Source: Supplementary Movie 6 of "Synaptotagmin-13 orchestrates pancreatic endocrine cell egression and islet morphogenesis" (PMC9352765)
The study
The authors ask what Syt13, an atypical member of the Synaptotagmin family of membrane trafficking proteins, does in developing mouse pancreatic endocrine cells. They use knockout mice, pancreatic cultures and MDCK cells, a dog kidney epithelial line, as a model for its cell biology.

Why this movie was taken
It is part of the work on where Syt13 sits in the endomembrane system. Live MDCK cells overexpress Syt13 fused to Venus (green). LysoTracker Red labels lysosomes (shown in magenta). Cells were serum-starved for 30 min, labelled, then chased for 60 min in growth medium. No other treatment is stated. Zeiss LSM880 confocal, AiryScan2 Fast mode. Three panels show the same field: merge (left; green plus magenta overlap looks white), Syt13-Venus (middle), LysoTracker (right). The printed clock runs from 0 to about 342 s over 107 frames, about 3.2 s apart; the methods state 350 ms, so the interval is unsure. The bar above the clock appears to be a progress bar. Scale bar 5 µm.

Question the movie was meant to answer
How do the positions and movements of Syt13-Venus and LysoTracker signals compare over time?

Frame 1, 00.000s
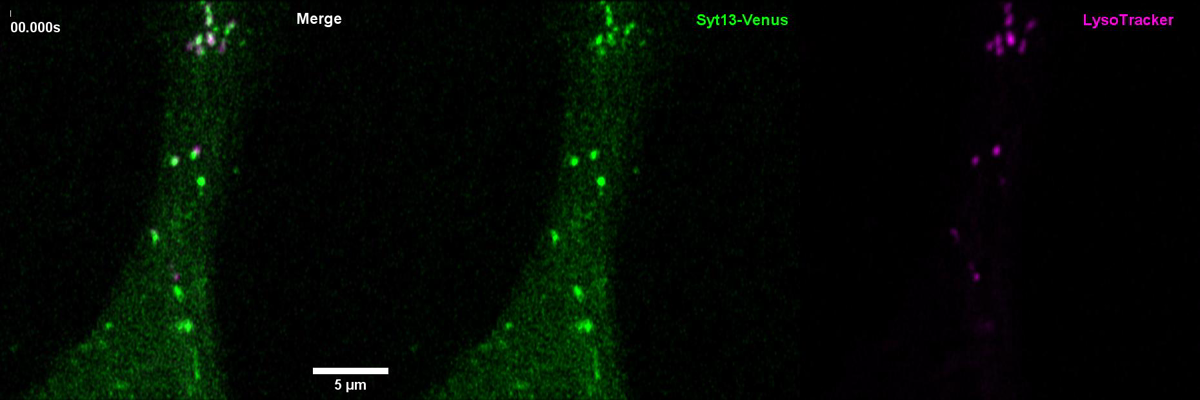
Part of an MDCK cell is in view, a broad region tapering into a narrow arm, with Syt13-Venus vesicles scattered along it. Syt13 is an atypical synaptotagmin: its C2 domains lack the usual calcium-binding residues, so it is thought to act in membrane traffic without being a classical calcium sensor. LysoTracker is a weak base trapped by protonation, so it reports acidic lumens, meaning lysosomes but also late endosomes. In other cells, such organelles travel both ways along microtubules on kinesin and dynein, pausing often, and exchange cargo by fusion or brief contact. The movie asks whether Syt13 rides on these organelles or merely passes near them.

At the start Syt13 already sits on a mixed population. In the cluster in the narrow arm, most acidic organelles also carry Syt13, as do the two puncta midway along. Toward the broad region, several bright Syt13 puncta have little LysoTracker, and one acidic spot has little Syt13. These are probably less acidic endosomes or Golgi-derived carriers, though overexpression could spread Syt13 beyond its normal sites. The fainter haze may be Syt13 in other membranes or out of focus. A short Syt13 streak in the broad region may be a tubule. Shared movement, still untested, would be stronger evidence than overlap.

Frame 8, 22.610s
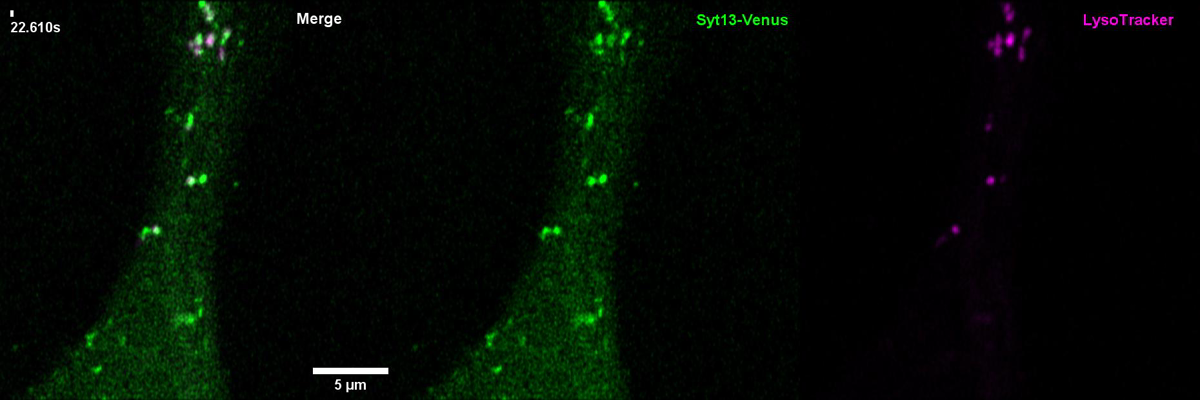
Syt13 travels with some acidic organelles rather than just lying near them. One carrier creeps about 2 µm up the arm over the last 16 s, with Syt13 leading and a weaker LysoTracker signal at its rear. In the mid-arm, another labelled organelle moves toward a nearly stationary Syt13 punctum and stops beside it. The two stay distinct and the partner gains no clear acid signal, so this looks like contact or chance proximity, not fusion.

Along the cell's left edge, puncta shift a few µm in the first 3–6 s, then settle. At the printed clock that is close to 1 µm/s, suggesting motor-driven runs on microtubules, though identities are uncertain across such jumps. Moving puncta often show separated signals that overlap again at rest, probably because the channels were recorded slightly apart in time. The earlier "acidic spot with little Syt13" may therefore have been a moving carrier.

The arm cluster barely moves, suggesting tethering or pausing, while non-acidic Syt13 puncta appear in the broad region.

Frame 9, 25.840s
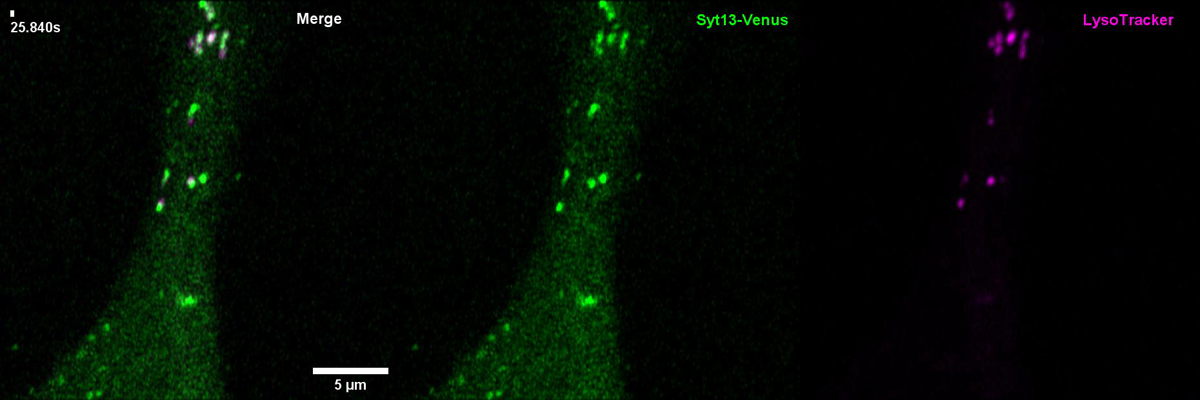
Syt13 and acidic content move together along the narrowing left edge of the cell, the clearest co-transport so far. Two Syt13 carriers that sat side by side both move up toward the arm and separate. The strongly acidic one covers about 1.6 µm, while its weakly acidic neighbour apparently overtakes it, covering almost 4 µm. By the printed clock that is about 0.5 and 1.2 µm/s, fitting motor-driven transport along microtubules. Each keeps its own LysoTracker level, so they probably pass or briefly touch without mixing contents. The faster carrier is elongated, perhaps stretched by motors or blurred by motion.

The slower arm carrier advances about 0.7 µm with Syt13 still ahead of the acid signal. At this speed, channel delay alone is a poor explanation, so this may be a Syt13-rich domain or a second vesicle attached to an acidic organelle. The mid-arm pair stays adjacent and distinct. In the broad region, the Syt13 streak shifts about 1 µm with barely detectable LysoTracker signal, possibly bleed-through.

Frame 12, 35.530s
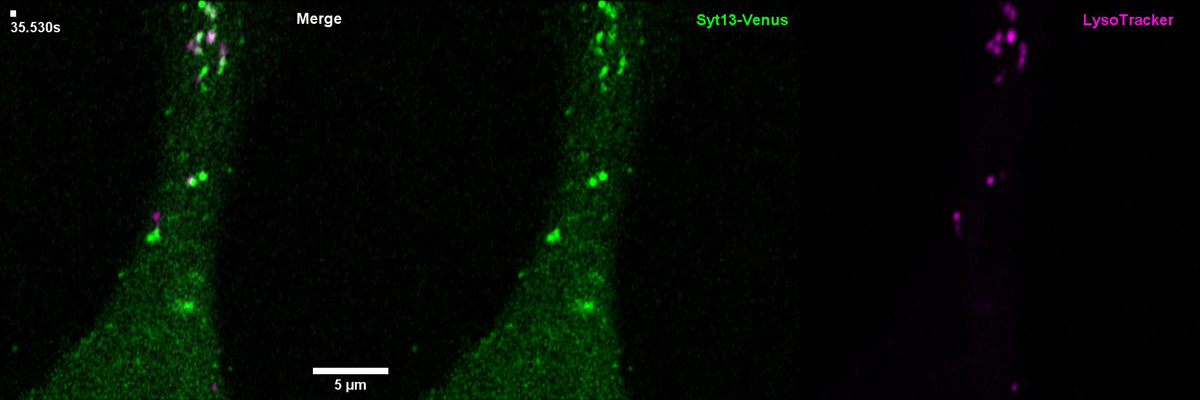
Syt13 carriers reverse direction while keeping their acidic cargo, as expected if kinesin and dynein compete on one organelle. At the left edge, the weakly acidic carrier first advances about 1.5 µm up the arm, then apparently runs back to its strongly acidic neighbour. Both then shift roughly 2 µm toward the broad region, up to about 1 µm/s by the printed clock. The Syt13 signal stays two-lobed, so they may be in contact, but fusion isn't shown.

The slower arm carrier pauses, then advances about 2.5 µm to the edge of the arm cluster. Its two signals largely overlap during the pause and separate again on the run, and LysoTracker trails in both directions of travel. This weakens my earlier Syt13-rich domain idea: channel delay during short bursts explains the offset better.

The mid-arm pair stays adjacent and distinct, suggesting a stable contact or shared anchorage. An acidic spot with little Syt13 appears at the broad region's right margin; one frame cannot tell whether it lacks Syt13 or is moving.

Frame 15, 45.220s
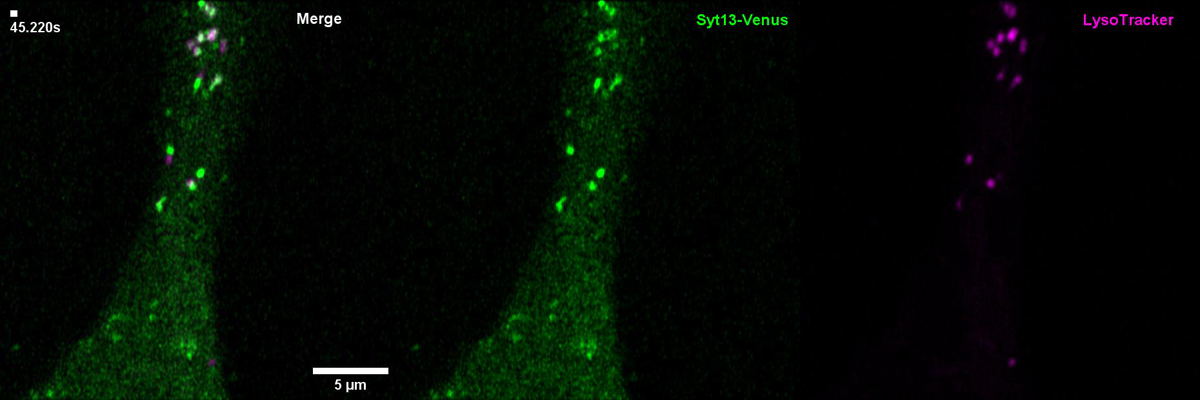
The left-edge carriers touch, then part, each keeping its own acidity, so their contact did not end in full fusion. Both turn back toward the arm, and in the last 3 s the strongly acidic one, already in front, runs about 3 µm, roughly 0.9 µm/s by the printed clock, leaving its weakly acidic partner behind and passing the still-paired mid-arm organelles. Syt13 and acid are offset in opposite directions before and after this reversal, as expected if LysoTracker is recorded slightly before Syt13. Read that way, the carrier dipped about 2 µm toward the broad region and returned between consecutive Syt13 images.

In the arm cluster, an elongated acidic profile resolves into two: one stays and the other moves about 1.5 µm toward the broad region with Syt13. This could be fission or two neighbours separating.

The acidic spot at the right margin shifts, then rests with faint Syt13, so it is probably Syt13-poor rather than Syt13-free. The broad region's Syt13 streak gives way to dimmer puncta, by dispersal or leaving focus.

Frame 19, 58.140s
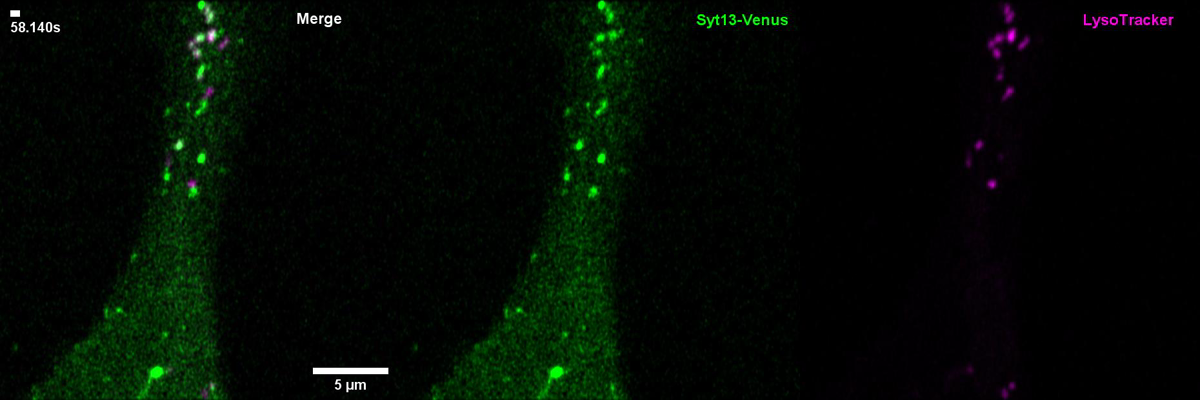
Syt13 membrane enters the broad region as a long, weakly acidic or non-acidic tubule, then draws up. A bright tubule appears at the field edge, bends into a roughly 4 µm arc, shortens over the next 3 s, and is now a round body with a short tail. This is probably an endosomal or Golgi-derived tubule pulled along microtubules and retracting, though sliding out of focus could also shorten it. The extended tubule shows no LysoTracker above the cell's haze although its Syt13 is very bright. A faint LysoTracker spot beside the round body lies where the body was just before, as channel delay predicts, so weak acidity or bleed-through in the body fits better than a separate neighbour.

The mid-arm pair separates from about 1 to 2 µm as the weakly acidic partner moves up the arm, so my idea of a stable contact was wrong; it was temporary.

At the left edge, the strongly acidic carrier pauses and its signals realign, supporting the channel-delay reading. Its weakly acidic neighbour dips toward the broad region, runs about 3 µm up the arm at roughly 1 µm/s, then apparently reverses. Another Syt13-positive acidic carrier appears to leave the arm cluster toward the broad region, with the expected offset.

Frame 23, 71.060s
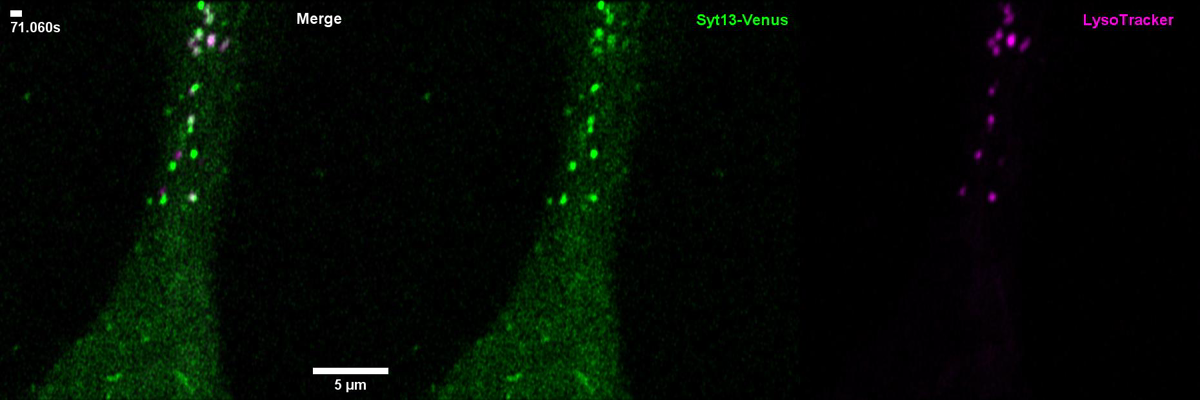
Syt13-positive acidic carriers leave the arm cluster one by one and move toward the broad region, each in its own short runs and pauses. The carrier that had just departed covers about 3 µm in 6 s, roughly 0.5 µm/s by the printed clock, backs up almost 1 µm and stops. A second, weakly acidic one sits still by the cluster, then runs nearly 2 µm in one 3 s step and partly reverses. The left-edge carriers and the mid-arm acidic organelle also shift this way, by different distances, while the cluster stays put. This argues against whole-cell drift and for motors engaging independently. Syt13 and LysoTracker separate during runs and mostly realign at rest, again fitting the channel delay.

In the broad region, the bright Syt13 body vanishes within 3 s, probably by leaving the focal plane or field, which makes tubule retraction less certain. Short Syt13 tubules later appear there without detectable LysoTracker, consistent with a less acidic Syt13 compartment.

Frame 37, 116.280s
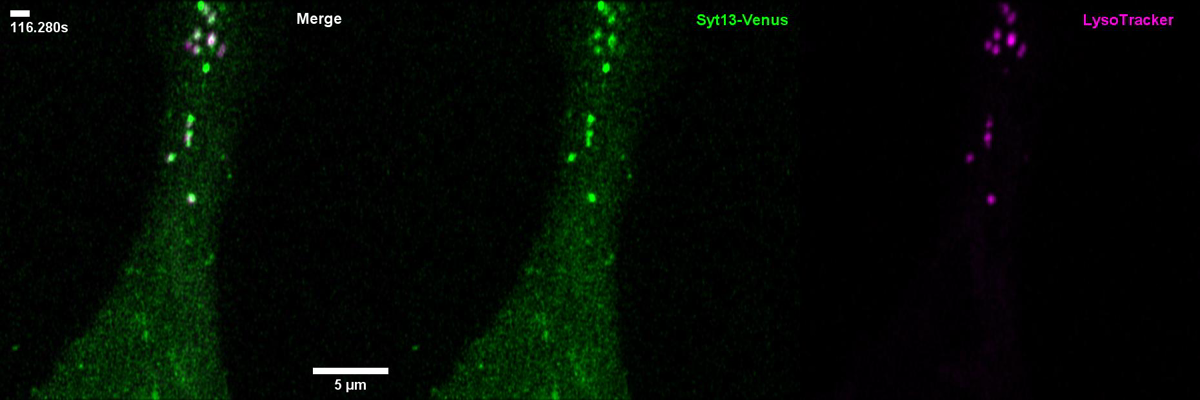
Syt13 and acidic content now share the longest transport yet. The leading weakly acidic left-edge carrier first dips about 2 µm, climbs back to the arm by 84 s, then runs nearly 10 µm into the broad region by 94 s. It covers about 6 µm in one 3 s step, near 1.9 µm/s by the printed clock, then slows. Its signals separate by over 2 µm in mid-run and realign at about 100 s, when it pauses, fitting the channel delay. It then heads on toward the field edge and is lost, so it probably left the field still acidic.

Traffic in the arm runs both ways. A weakly acidic Syt13 carrier climbs about 5.5 µm toward the cluster while a more acidic one descends over 2 µm; they apparently pass in separate lanes, probably on different microtubules, each keeping its acidity.

The acidic carrier that left the cluster earlier holds still until about 90 s with a second Syt13 lobe or tail, about 0.7 µm from its acidic body on the broad-region side. The tail moves with it over about 1.5 µm and remains at rest. Channel delay cannot explain that, so a Syt13-rich tubule or attached vesicle becomes plausible again here. Brief Syt13 tubules in the broad region again lack detectable LysoTracker.

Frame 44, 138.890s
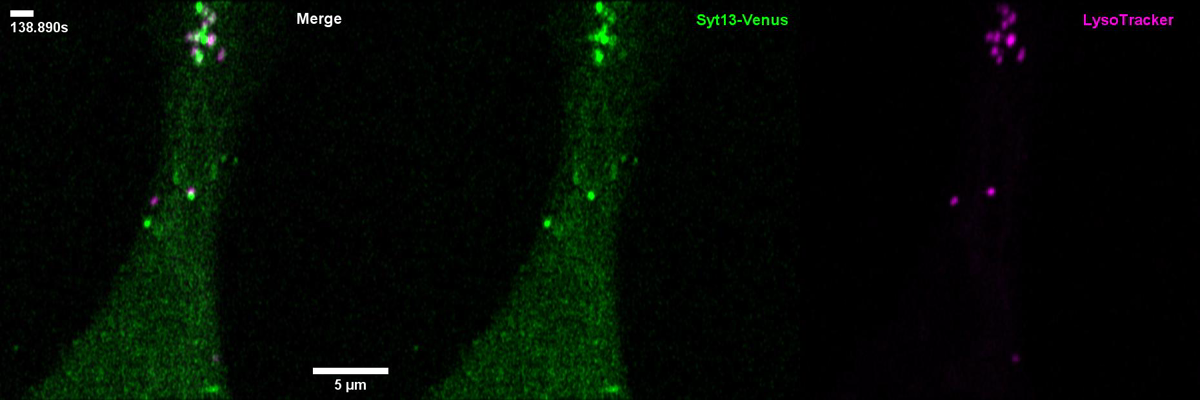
Syt13-positive acidic carriers that had spread along the arm now return to the arm cluster, so the cluster both releases and regains organelles. Two neighbours climb together, and at about 123 s their acid signals are resolved, with the more acidic one, initially behind, now in front and its Syt13 reaching ahead toward the cluster. Channel delay during a run explains that forward stretch without a tubule. By 126 s the leader is no longer separate and the cluster's total LysoTracker signal steps up by roughly a sixth, so it probably joined the cluster. The weakly acidic carrier left behind pauses, then reaches the cluster's edge by 139 s, about 5 µm from the pair's starting position. They overlapped while passing yet parted with different acidity, so they did not fully fuse. Arrival beside the cluster does not show fusion either.

The left-edge carrier does the opposite. It rests until about 129 s with its signals aligned, then runs about 4 µm toward the broad region, reaching roughly 1 µm/s, with LysoTracker trailing as channel delay predicts. The acidic organelle between them barely moves, arguing against cell drift.

An acidic organelle with little Syt13 enters the broad region and advances about 2 µm, so acidic transport does not require abundant Syt13.

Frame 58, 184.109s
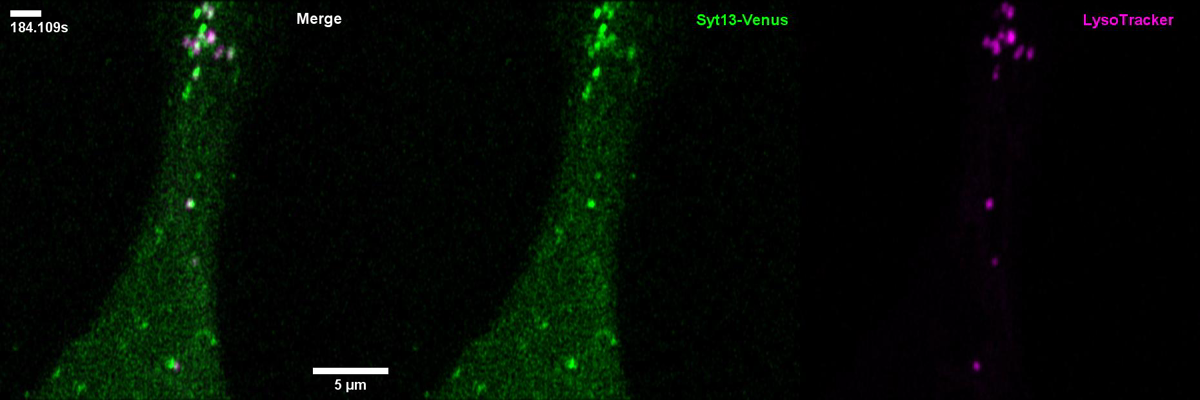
Syt13-positive acidic carriers now shuttle the length of the arm in both directions. The left-edge carrier first rests in the broad region with its signals aligned, then climbs back almost 7 µm by about 162 s. Its Syt13 then drops below the acid signal, marking another reversal, and it makes a roughly 15 µm run into the broad region by 184 s, mostly at about 1 µm/s, still acidic.

Another acidic organelle does the opposite, leaving the broad region and passing the nearly still mid-arm organelle without stopping. From 155 s it covers about 18 µm in 13 s, roughly 1.4 µm/s, with Syt13 ahead of the acid signal as channel delay predicts, and becomes an extra Syt13-positive acidic body beside the cluster, whose total LysoTracker signal rises as it arrives. Such speeds fit motors on microtubules; identity across the largest steps, over 5 µm, rests on the paired signals.

A dimmer acidic organelle with weak Syt13 climbs more slowly, so motor engagement varies between neighbours. A thin Syt13 tubule behind the left-edge carrier lacks acid signal, as does the lowest Syt13 punctum below the cluster, so Syt13 also occupies less acidic membranes.

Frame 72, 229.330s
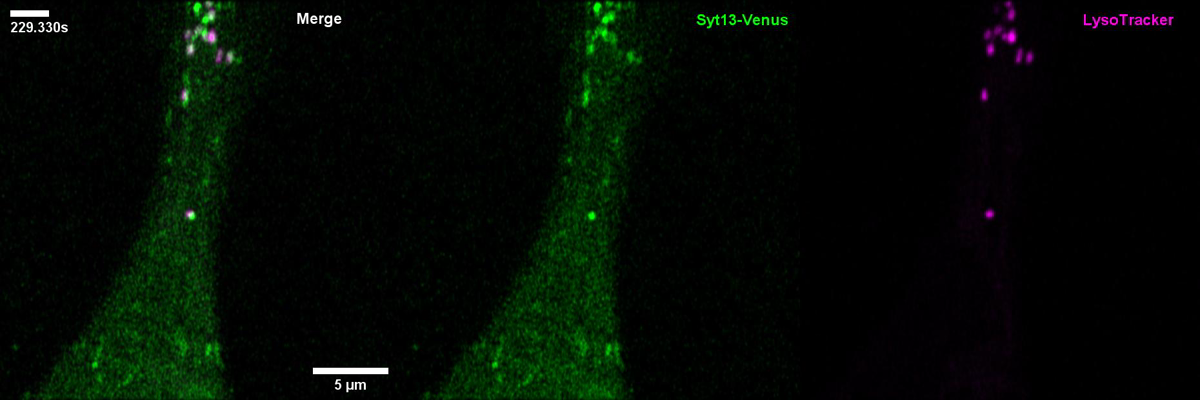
The far traffic into the broad region empties out, while the arm cluster stays put. The dimmer, Syt13-poor acidic organelle stops climbing and reverses at about 190 s, creeping at first, then running toward the broad region at up to about 0.9 µm/s by the printed clock. It covers about 8 µm by 210 s and is gone by 213 s, probably having left the field. The acidic carrier in the broad region also disappears, but its Syt13 and LysoTracker blur and dim together, suggesting it left focus rather than lost acidity.

The mid-arm organelle rests with aligned signals, then steps about 1 µm toward the broad region between 207 and 213 s and largely stops again, suggesting brief motor engagement between tethered pauses.

Below the cluster, an elongated Syt13 profile lacks clear acid signal from about 200 s. After 223 s an acidic organelle leaves the cluster's edge, about 2 µm away, and by 229 s it lies on this profile. Passage, contact and fusion remain possible. Short Syt13 tubules elsewhere come and go without detectable LysoTracker, again suggesting a separate, less acidic compartment.

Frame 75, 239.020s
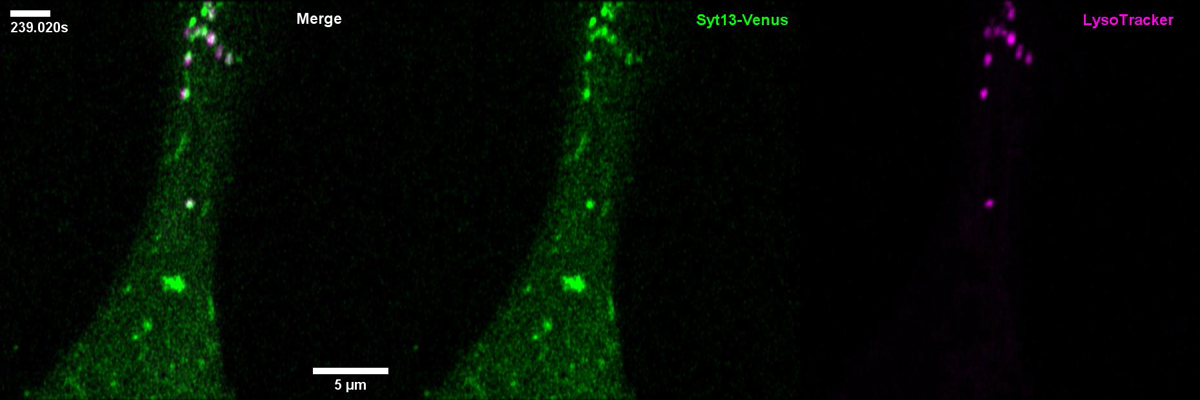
A large Syt13 compartment with little or no detectable acid moves through the broad region, while the acidic organelles mostly rest. It appears abruptly by 232 s as a bright body over 1 µm wide and advances about 3.5 µm toward the arm by 239 s. That is roughly 0.5 µm/s by the printed clock, compatible with microtubule transport if it is one object. No LysoTracker above the cell's haze overlies it. At 232 s, however, a faint acidic spot lies about 3.5 µm behind it, where a fast-arriving body could have been when LysoTracker was recorded, so weak acidity isn't excluded; the spot could equally be another organelle. The body dims and spreads sideways at 235 s, then looks compact but ragged, so it may be a cluster of vesicles and tubules, or one body changing focus and distorted by motion. An endosome or Golgi-derived carrier is plausible; neither is identified here.

Below the cluster, the acidic organelle stays on its Syt13 profile for the whole interval as the profile becomes rounder. Simple passage is now less likely, but contact and fusion remain unresolved. The mid-arm organelle steps about 0.7 µm toward the cluster, then realigns its signals at rest. A new Syt13 tubule in the arm also lacks acid signal.

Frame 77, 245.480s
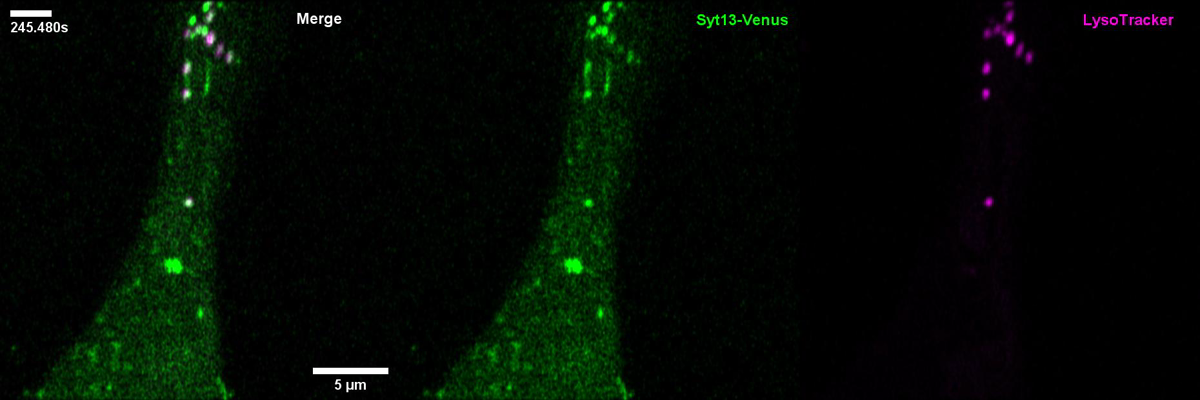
Syt13 membrane now spans the gap between two Syt13-positive acidic organelles just below the arm cluster. A thin strand without detectable LysoTracker persists between them while their acidic bodies draw closer, from about 2.2 to 1.7 µm, mainly because the upper one moves during the last 3 s. This could be a tubule reaching from one organelle to the other, or a separate carrier on the same track; membrane continuity and active pulling are not shown, and both acid signals stay distinct.

The large Syt13 compartment in the broad region slows but still moves about 1 µm toward the arm and becomes more compact, still without clear acid. Its persistence argues against a chance gathering of vesicles, though a cluster moving together remains possible.

The arm's earlier Syt13 tubule disappears as another non-acidic profile appears beside the organelle pair and thins to a roughly 2 µm strand. That could be one tubule moving about 4 µm, or two different ones. The mid-arm organelle rests with aligned signals.

